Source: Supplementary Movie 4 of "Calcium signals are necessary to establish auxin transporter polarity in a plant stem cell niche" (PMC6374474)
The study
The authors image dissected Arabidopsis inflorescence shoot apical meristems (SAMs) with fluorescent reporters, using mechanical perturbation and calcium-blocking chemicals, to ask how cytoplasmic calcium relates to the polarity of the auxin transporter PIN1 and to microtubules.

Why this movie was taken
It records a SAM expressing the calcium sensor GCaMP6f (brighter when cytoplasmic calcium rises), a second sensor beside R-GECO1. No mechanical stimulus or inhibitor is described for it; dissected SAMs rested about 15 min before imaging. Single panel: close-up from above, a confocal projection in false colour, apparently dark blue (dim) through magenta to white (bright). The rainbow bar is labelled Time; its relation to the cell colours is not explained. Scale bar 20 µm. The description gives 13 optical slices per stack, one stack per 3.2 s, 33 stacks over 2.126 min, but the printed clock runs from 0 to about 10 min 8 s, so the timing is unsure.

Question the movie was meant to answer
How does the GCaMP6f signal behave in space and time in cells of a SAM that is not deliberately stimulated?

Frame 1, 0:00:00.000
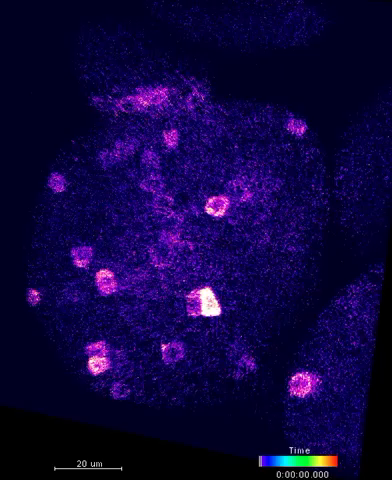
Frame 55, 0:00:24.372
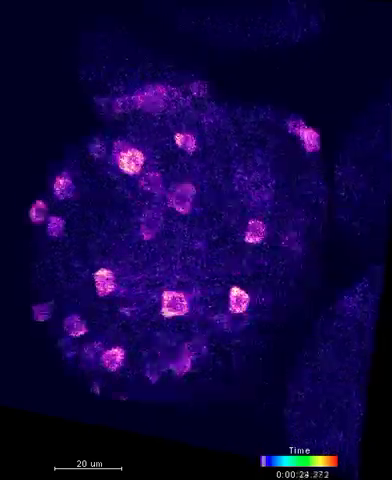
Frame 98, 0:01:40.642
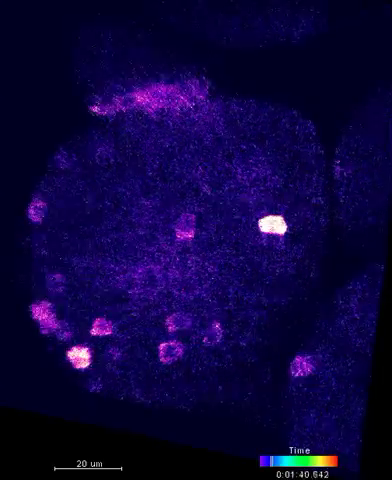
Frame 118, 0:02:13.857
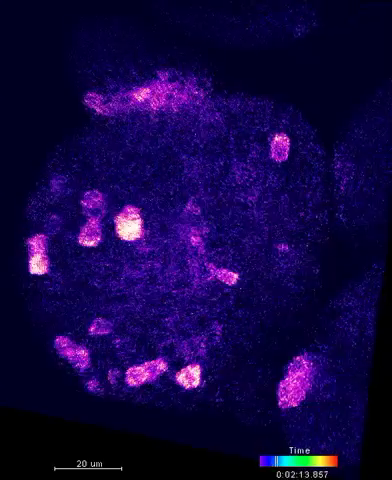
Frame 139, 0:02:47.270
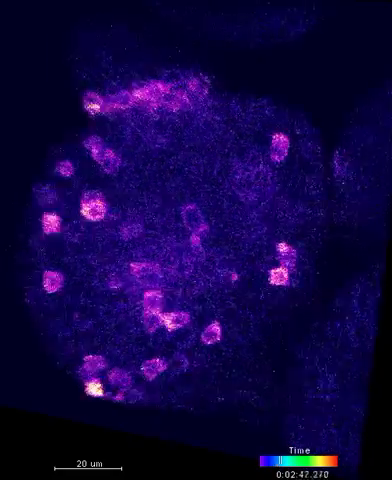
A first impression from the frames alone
One primordium fires mainly from two recurring sites that appear to take turns. Seen: the visible bright activity in this primordium falls mainly at two places. The first is lit around 0:00-0:19, 1:40-2:33, 3:30-3:44, 5:42-7:03 intermittently, and 8:10-8:33. The second, about two cells away, is lit around 5:00-5:24 and again around 8:52-9:49, when the first is dark or very weak in the sampled images. The notes record single flashes but not this recurrence. Inference: a few cells may be pacemaker-like or stressed, or only these cells lie within the imaged depth or express enough sensor. The alternation could be chance, since the second site has only two episodes.

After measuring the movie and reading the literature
Two spots flash repeatedly in a flower bud
In one young bud beside the plant's growing tip, calcium flashes came back at the same two places during ten minutes, but repeats are common across the whole tip and the apparent turn-taking does not hold up well.

What is missing comes first. The cause could not be tested: the movie has no cell outlines, no depth information and no control that forces calcium high in every cell. It also covers one primordium for ten minutes.

What is seen is simple. The primordium at the lower right flashes at two places, which account for 92 of 97 lit-spot detections. Both go dark and light again. Control spots in the same primordium stay below 18 units while the sites reach 325-443, so this is not noise, drift or repeated video frames. The first place is a group of at least three touching cell-sized parts. The second is one cell-sized spot with three strong and two weak episodes.

Recurrence is ordinary in this tissue. In the meristem 103 of 112 active spots fired at least twice, with a median of 18% of the time lit; the primordium spots fall in the same range. What differs is coverage: 33% of the primordium area ever lit, against 89% of the meristem. The primordium is dimmer at rest, which suggests focus or sensor level, but a meristem patch of moderate brightness is nearly silent too. Focus, expression and excitability therefore remain unseparated.

Turn-taking is weak. Two of the five second-site episodes overlap the first site (3:22 and 5:45-5:50), and both sites are detected together in 4 of 26 stacks. The order does not alternate. Shift tests give p = 0.05-0.21. In its favour, overlap is below expectation at every threshold, an episode permutation gives p = 0.037, and only 1.6-4.2% of 612 non-independent meristem groupings look as exclusive. But the pair was chosen after viewing, and 614 meristem pairs at a similar spacing overlap at 0.95 of expectation.

The two-site pattern was found in 0 of 5 other movies. Movie 1 primordia show repeats at 80 of 149 roughly counted sites, scattered rather than confined to two. In Movie 8, with the same sensor, one primordium lights broadly after ablation.

The source paper already says that a few cells spike repeatedly over minutes, without mapping them. Fly-disc papers describe local spikes and modelled initiator cells. What is left as new is only the position of two repeat sites in one primordium. The likeliest account is ordinary repeated spiking in the visible cells, with chance staggering.

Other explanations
1. Intrinsically more excitable, pacemaker-like or initiator cells: about 11%. For: the same places re-light while two control spots stay below 18 units. Against: recurrence is equally common in the SAM, 103 of 112 spots; intervals are irregular. Untested: regular timing, driving of neighbours, sensor level.

2. Real mutual exclusion between the sites: about 4%. For: zero overlap at threshold 80, permutation p = 0.037, lowest 1.6-4.2% of SAM groupings. Against: 2 of 5 site-2 episodes overlap site 1 at threshold 60, both detected in 4 of 26 stacks, shift p above 0.05 at 4 of 5 thresholds, no strict order, chosen after viewing; 614 SAM pairs at 25-60 px overlap at 0.95 of expectation.

3. Damage or stress from dissection or the neighbouring tissue: about 7%. For: dissected sample, sites on one flank. Against: similar activity across the SAM. No damage marker, so untested.

4. Patchy sensor expression: about 3%. For: a promoter can be patchy. Against: in Movie 8, same sensor in another sample, the left-hand primordium lights broadly by frames 120-168, although a smaller one keeps a dark centre at frame 108. Untested in this specimen.

5. Playback or compression artefact: rejected. Flashes are cell-shaped, several with a dark nucleus, and rise and fall over many stacks. The held opening frames affect only the first episode.

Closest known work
Nearest: PMC6374474 (source, opened): same movie; says a few cells spike repeatedly over minutes. Left as new: only the position of two repeat sites in one primordium, and an unproven low overlap.
PMC8601605 (opened, keyword passages): Drosophila wing disc; in simulations spikes occur only at 'initiator cells' among 'standby cells'. Same idea of few firing cells; differs in kingdom, gap-junction/IP3 mechanism and reliance on a model.
PMC5317010 (opened, keyword passages): fly imaginal discs; spikes confined to local domains of neighbouring cells, like site 1; no two-site alternation in the passages read.
PMC4980486 (not opened, abstract only): wing-disc injury waves, more distant.
Other searches gave no further paper on single-cell spiking in shoot meristems; they match titles and abstracts only, so this absence is weak evidence.

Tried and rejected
Repeated frames: opening frames nearly static, so resampled per stack. Display noise: control spots flat. Drift: site 2 stays within a few pixels between episodes about 4 min apart. Single-cell reading of site 1 rejected. Comparison of the merged site 1 with single SAM spots was unfair, so repeated with merged triples. Episode counts depend on baseline: site 2 has 3 episodes at threshold 80 in a check and 4 in a check, one of a single sample. Event maps of Movies 2 and 3 dropped: 35,341 and 4,474 detections, mostly oscillation or noise. My first draft named only one overlap, the 5:45-5:50 handover; the 3:22 (202 s) overlap was missed and is now reported.

